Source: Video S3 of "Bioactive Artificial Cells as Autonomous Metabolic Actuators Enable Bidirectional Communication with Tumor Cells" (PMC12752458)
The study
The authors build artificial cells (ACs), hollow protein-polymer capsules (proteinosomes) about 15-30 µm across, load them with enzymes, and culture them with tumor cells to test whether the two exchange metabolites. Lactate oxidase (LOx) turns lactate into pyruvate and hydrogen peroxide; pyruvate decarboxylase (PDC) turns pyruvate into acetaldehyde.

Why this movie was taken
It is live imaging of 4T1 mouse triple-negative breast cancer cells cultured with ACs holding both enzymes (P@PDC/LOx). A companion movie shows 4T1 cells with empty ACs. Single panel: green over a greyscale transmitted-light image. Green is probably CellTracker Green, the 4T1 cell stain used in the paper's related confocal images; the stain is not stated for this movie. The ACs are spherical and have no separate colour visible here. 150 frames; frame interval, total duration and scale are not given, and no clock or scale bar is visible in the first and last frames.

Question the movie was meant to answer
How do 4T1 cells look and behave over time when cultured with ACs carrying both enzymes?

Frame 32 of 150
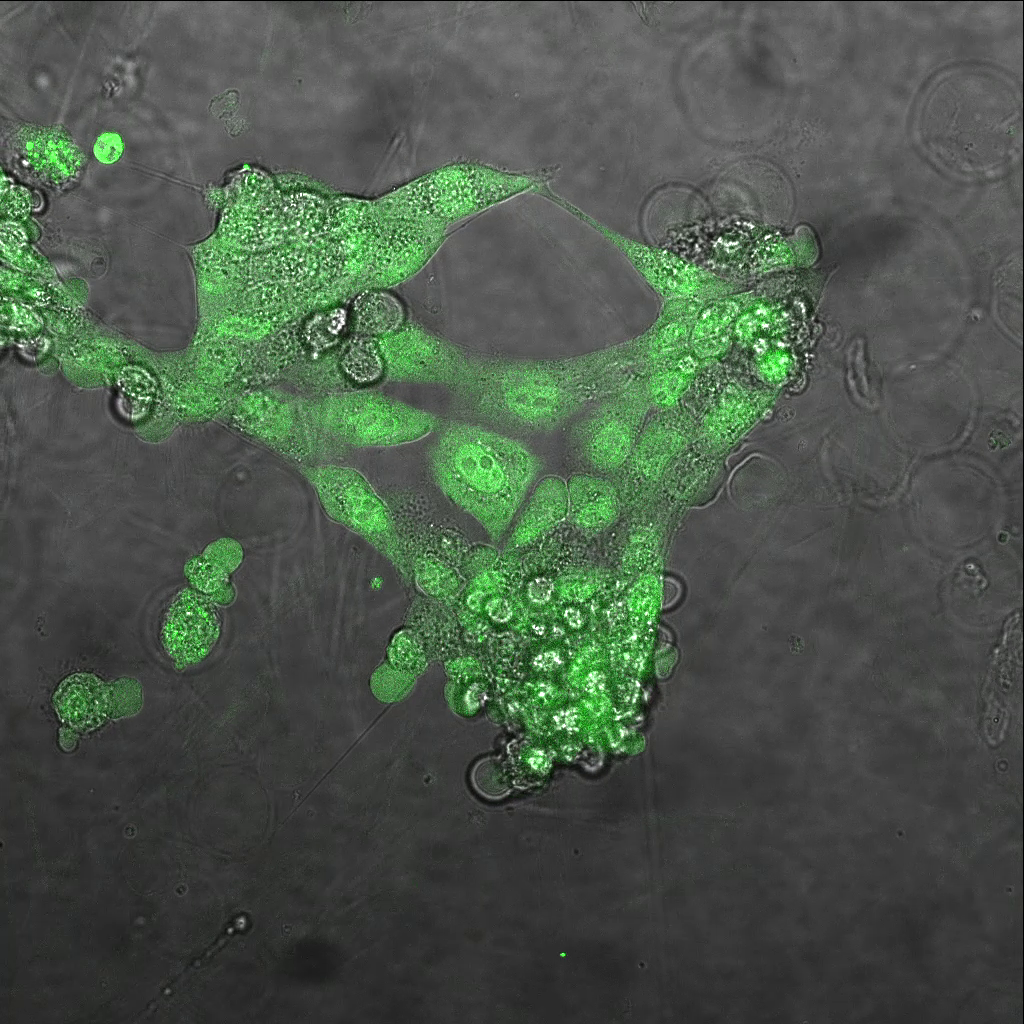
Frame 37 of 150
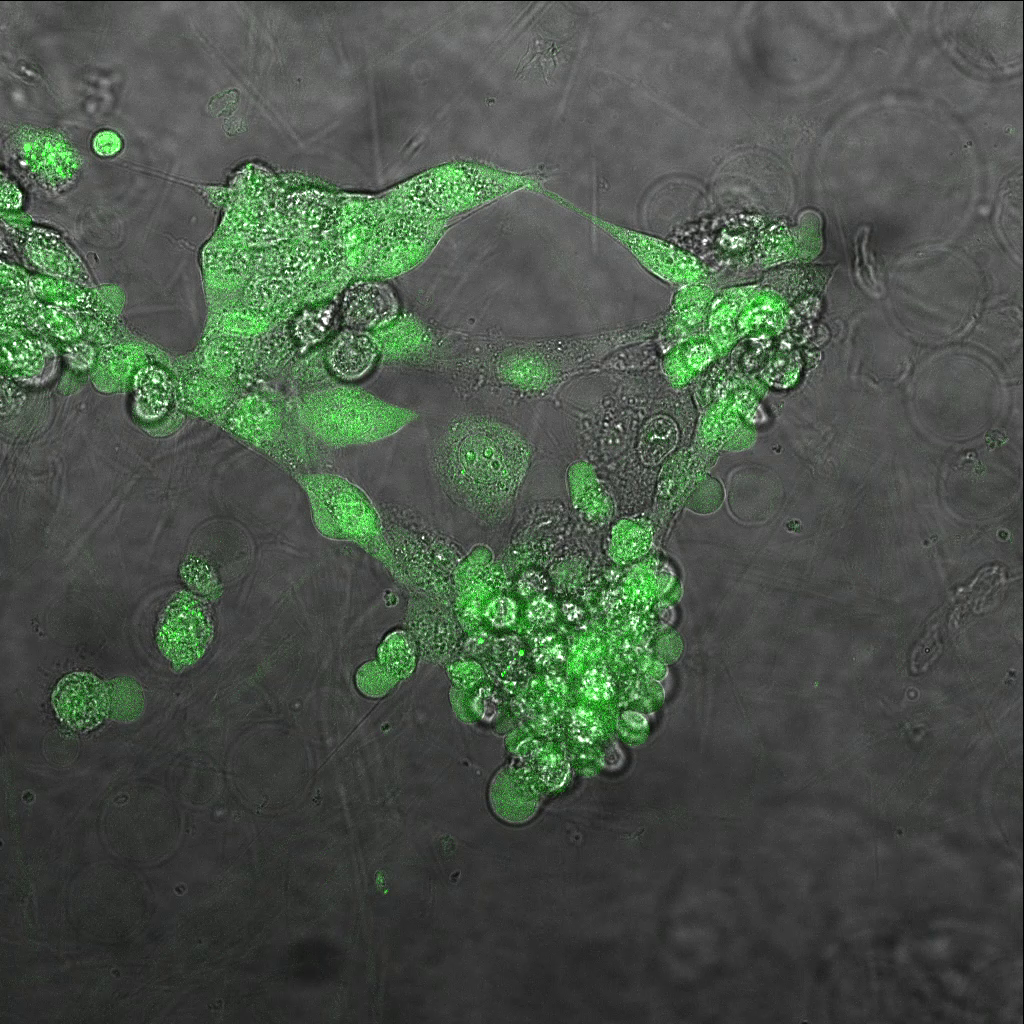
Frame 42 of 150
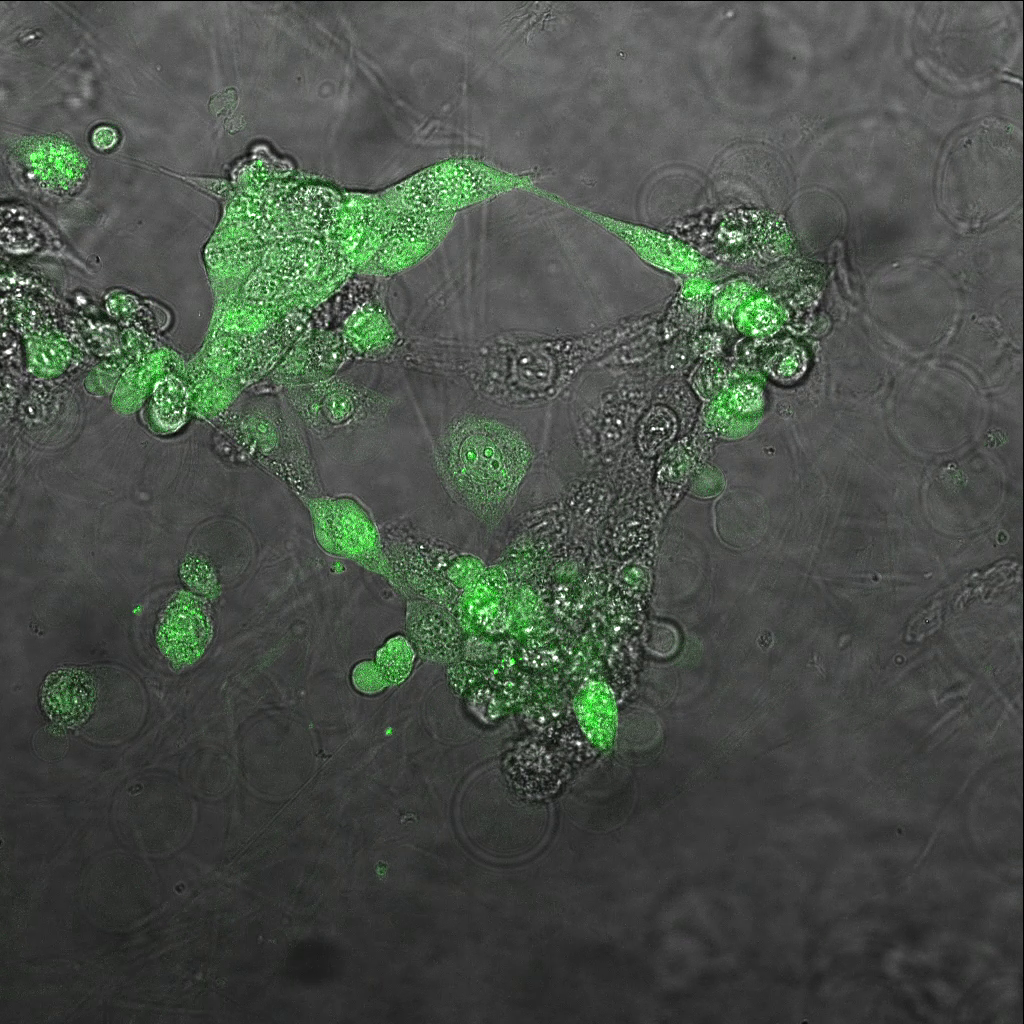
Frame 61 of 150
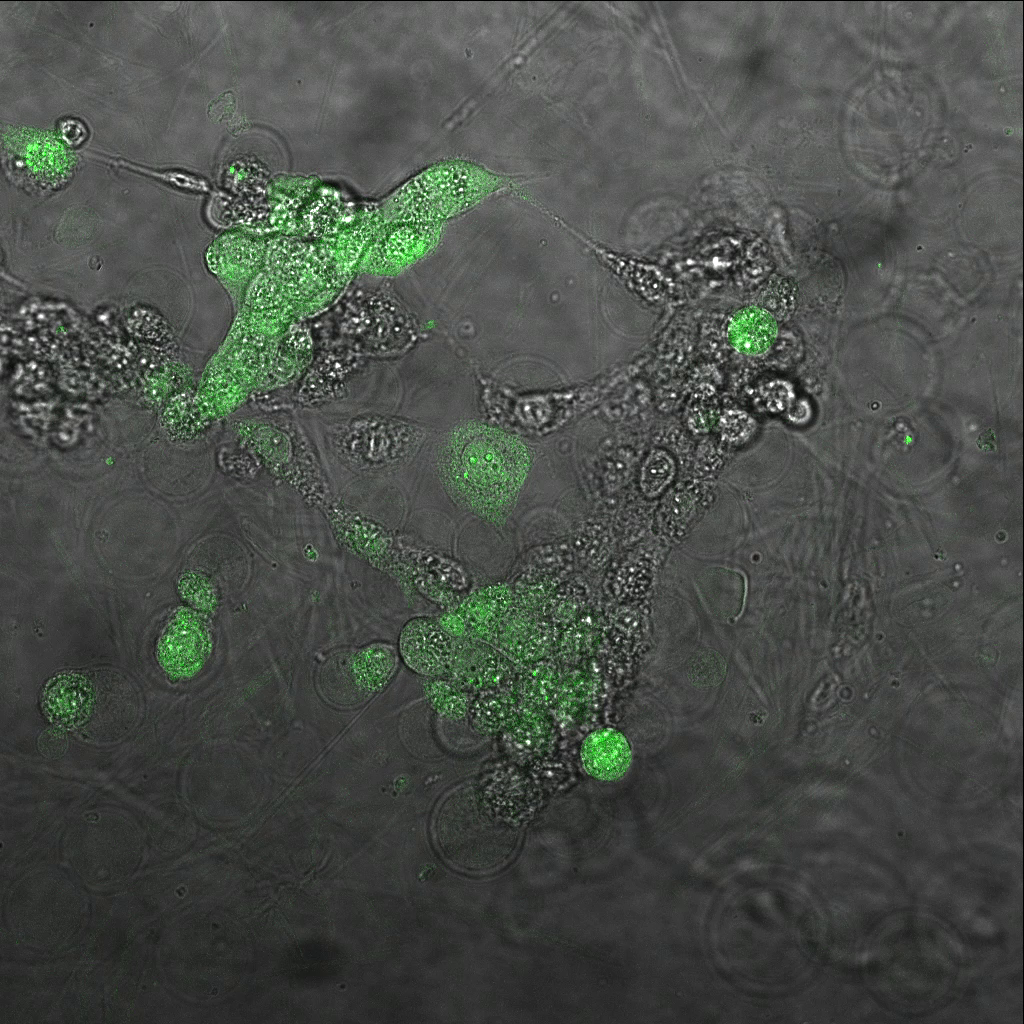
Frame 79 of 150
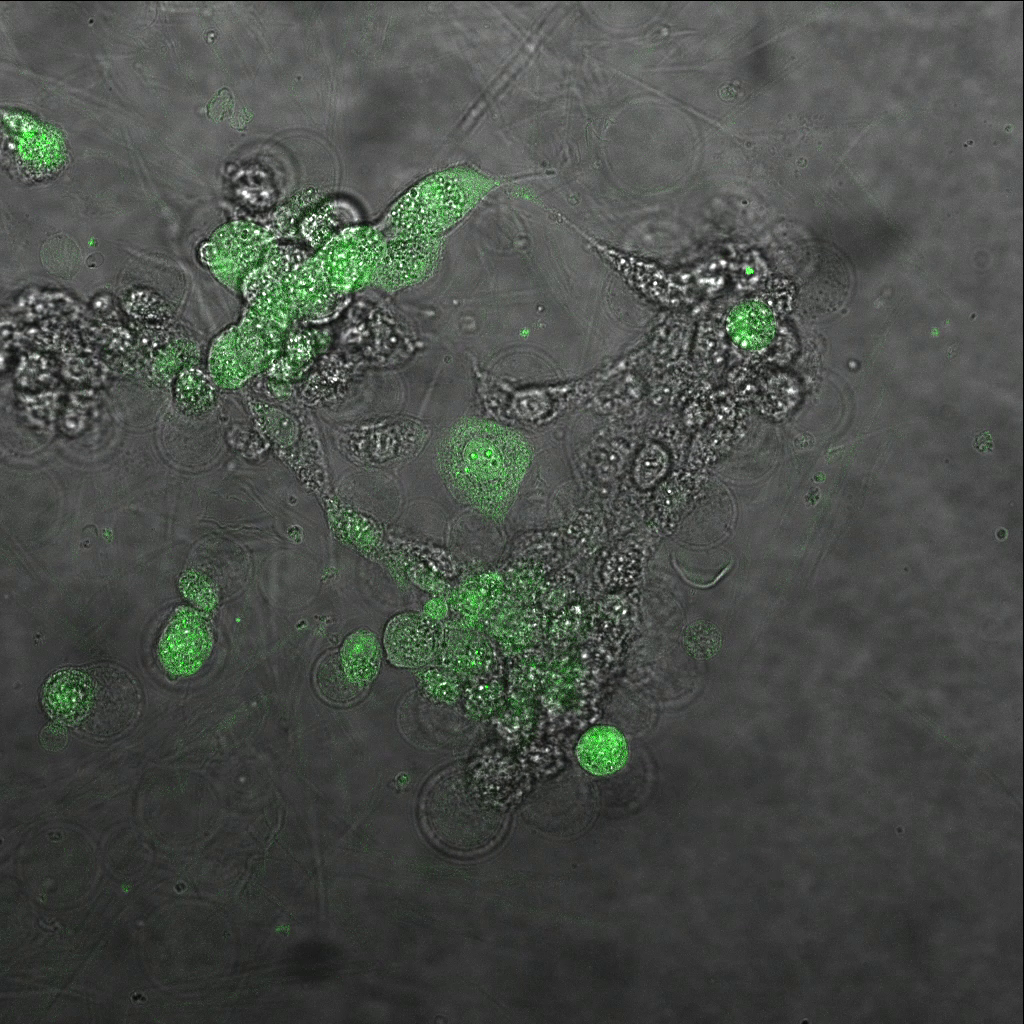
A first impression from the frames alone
One flat cell loses part of its stain in a single step, then stays preserved like a fixed cell with bright nucleoli. Frames: the cell brightens and draws in its borders by frame 32 and is abruptly dimmer by frame 35. Its flat outline, cytoplasmic stain and two bright nucleolar spots then persist to frame 150, apart from shared focal dips. Flat neighbours that failed at about the same time are nearly unstained granular ghosts. Established: thiol-reactive tracker dyes can bind protein, and aldehydes and oxidants can crosslink protein. Inference: this cell lost its soluble dye but kept a bound or crosslinked pool, so two end states (preserved and emptied) may exist side by side. Acetaldehyde from PDC is one candidate cause; higher dye or thiol content before death is another.

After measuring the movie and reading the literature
One dying cell keeps part of its dye
Beside enzyme-loaded artificial cells, one flat tumour cell (1 of 8 followed) suddenly lost about 57% of its green dye and kept the rest with no later decline to the end of the movie, while five of its seven followed neighbours went nearly dark within about ten frames and two kept some dye for longer.

What caused the retention is untested: there is no impermeant dye, extraction, protein-size tracer or LOx-only movie, and the stain itself is not stated.

What is seen is solid for one cell. It brightens to about frame 31, then loses 57% of its integrated green between frames 34 and 35 and 62% by 36. Other regions do not step, focus is held and clipping is small. The remainder does not decline to frame 150 except in dim frames shared across the field, where the transmitted image also blurs. Nucleoli are dark in green before the step and the brightest spots after it, and this is not overlay from transmitted light. Movement largely stops. 'Like a fixed cell' is too strong: area falls about 16% and nuclear contrast rises.

I then followed eight interior cells. N2 drops to 0.42 of its signal in one frame, much like the flat cell (0.44), and N1 and N6 to about 0.3. Five of seven neighbours are below 10% by about ten frames, four by measurement and one by eye. Two are exceptions: N4 keeps a green nucleus for at least 11 frames, and N5 stays green to frame 79 and weaker later. Rounded objects and part of the heap also stay green. Retention is graded, so two separate end states are not shown. The nucleolar reversal is clear in one of eight cells and possible in two.

This count weakened my first explanation. Balloons appear in N4-N7, of which two retained stain, and N1-N3 emptied with none seen. So ballooning does not predict emptying, and arrest before full rupture is only a possibility. The three longest retainers were also the brightest just before failing, which favours a dye, thiol or thickness effect, although brightness at a common earlier frame does not separate them.

I keep, at about 50%, the modest reading that free dye escapes and a bound or slowly released pool remains. That agrees with part of the first reader's inference. Acetaldehyde as fixative is weak: about 80 uM against 65-70 uM with empty ACs, and adjacent cells emptied in the same bath; local doses are unknown.

The paper says only that cells die progressively; none of the figures viewed, including S25, follows one cell. The nearest paper opened separates small-tracer loss from rupture (PMC10987646). What remains is one cell's striking dye retention and a caution that residual green, labelled 'Live cells' in Fig. 5F, need not mean alive. Interest is low.

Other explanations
1. More dye, thiol or thickness before death, about 20%. FOR (this goes against my first draft): the three longest retainers were the brightest just before failing (N5 about 117 and N4 about 95, window maxima; flat 104), while N1, N6, N2, N7 read 79, 72, 61, 54 and N3 84 at most. AGAINST: at frame 30, N4 and N5 (92, 99) were not above N1 and N6 (98, 95) in the contaminated window maxima; brightness rises with contraction, N4 and N5 died later, and a proportional dye excess would not change the fraction kept. Post hoc, n = 8.
2. Peroxide oxidation or crosslinking, about 10%. FOR: H2O2 about 3.2 uM against 0.25 uM with empty ACs (Fig. S21). AGAINST: adjacent emptied cells shared the bath; local dose unknown.
3. Acetaldehyde preservation, about 5%. AGAINST: bulk about 80 uM against 65-70 uM with empty ACs (Fig. 5C), far below usual fixative doses (established knowledge). Local dose unmeasured.
4. Alive with partial dye export, about 5%: no impermeant dye to exclude it; single-frame loss, arrest and no recovery speak against it.
5. Autofluorescence of a dead cell, about 5%: the slight late rise fits; dark ghosts alongside do not.
6. Focus, thickness or display artefact, <5%: rejected for the step. Thickness could still affect absolute levels.

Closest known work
PMC10987646 (opened, passages), nearest: in ferroptosis, small-tracer loss and full rupture can be separated, and NINJ1-null macrophages die yet keep ballooned shapes. Same: death without immediate full content loss. Differs: macrophages, genetic loss, ballooned not flat shape. Left as new: only one movie's description of cell-to-cell spread in dye retention and one clear nucleolar reversal.
PMC5074294 (opened, passages): heat-killed phytoplankton can overlap live cells in CMFDA/FDA signal. Same: dead cells may be green. Differs: algae, stained to assay vitality, not loss from pre-stained cells.
PMC11947162 (opened, passages): ferroptosis spreads between touching cells; no dye-retention result in the passages read.
PMC9754625 and PMC8289853 (not opened): leads only.
My searches did not return a paper on nucleolar reversal of a tracker dye at death; the search covers titles and abstracts only.

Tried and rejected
Global bleaching, gain or focus change at 34->35: rejected. Transmitted-light bleed as the source of green nucleoli: rejected, white ghost nucleoli read 1-4 green.
My own claims withdrawn after a check: (a) N4 emptied in one frame: wrong, ROI missed its moved nucleus; (b) N4 as clean counterexample to pre-death brightness: withdrawn; (c) ballooning separates emptied from retaining cells: contradicted by N1-N5; (d) nucleolar reversal as transient marker in neighbours: 1 clear of 8, 2 possible.
Failed or limited measurements: window maxima for N4, N5, N7 contaminated by adjacent cells; N3 and N5 disc ratios in a check invalid (displaced ROI; N5 pre value 5 fell on background); block-drop count triggered by movement in the control (3365 of 164554 against 659 of 32763), so it neither shows nor excludes the event with empty ACs. Literature searches for aldehyde or peroxide 'fixed' corpses gave no match.

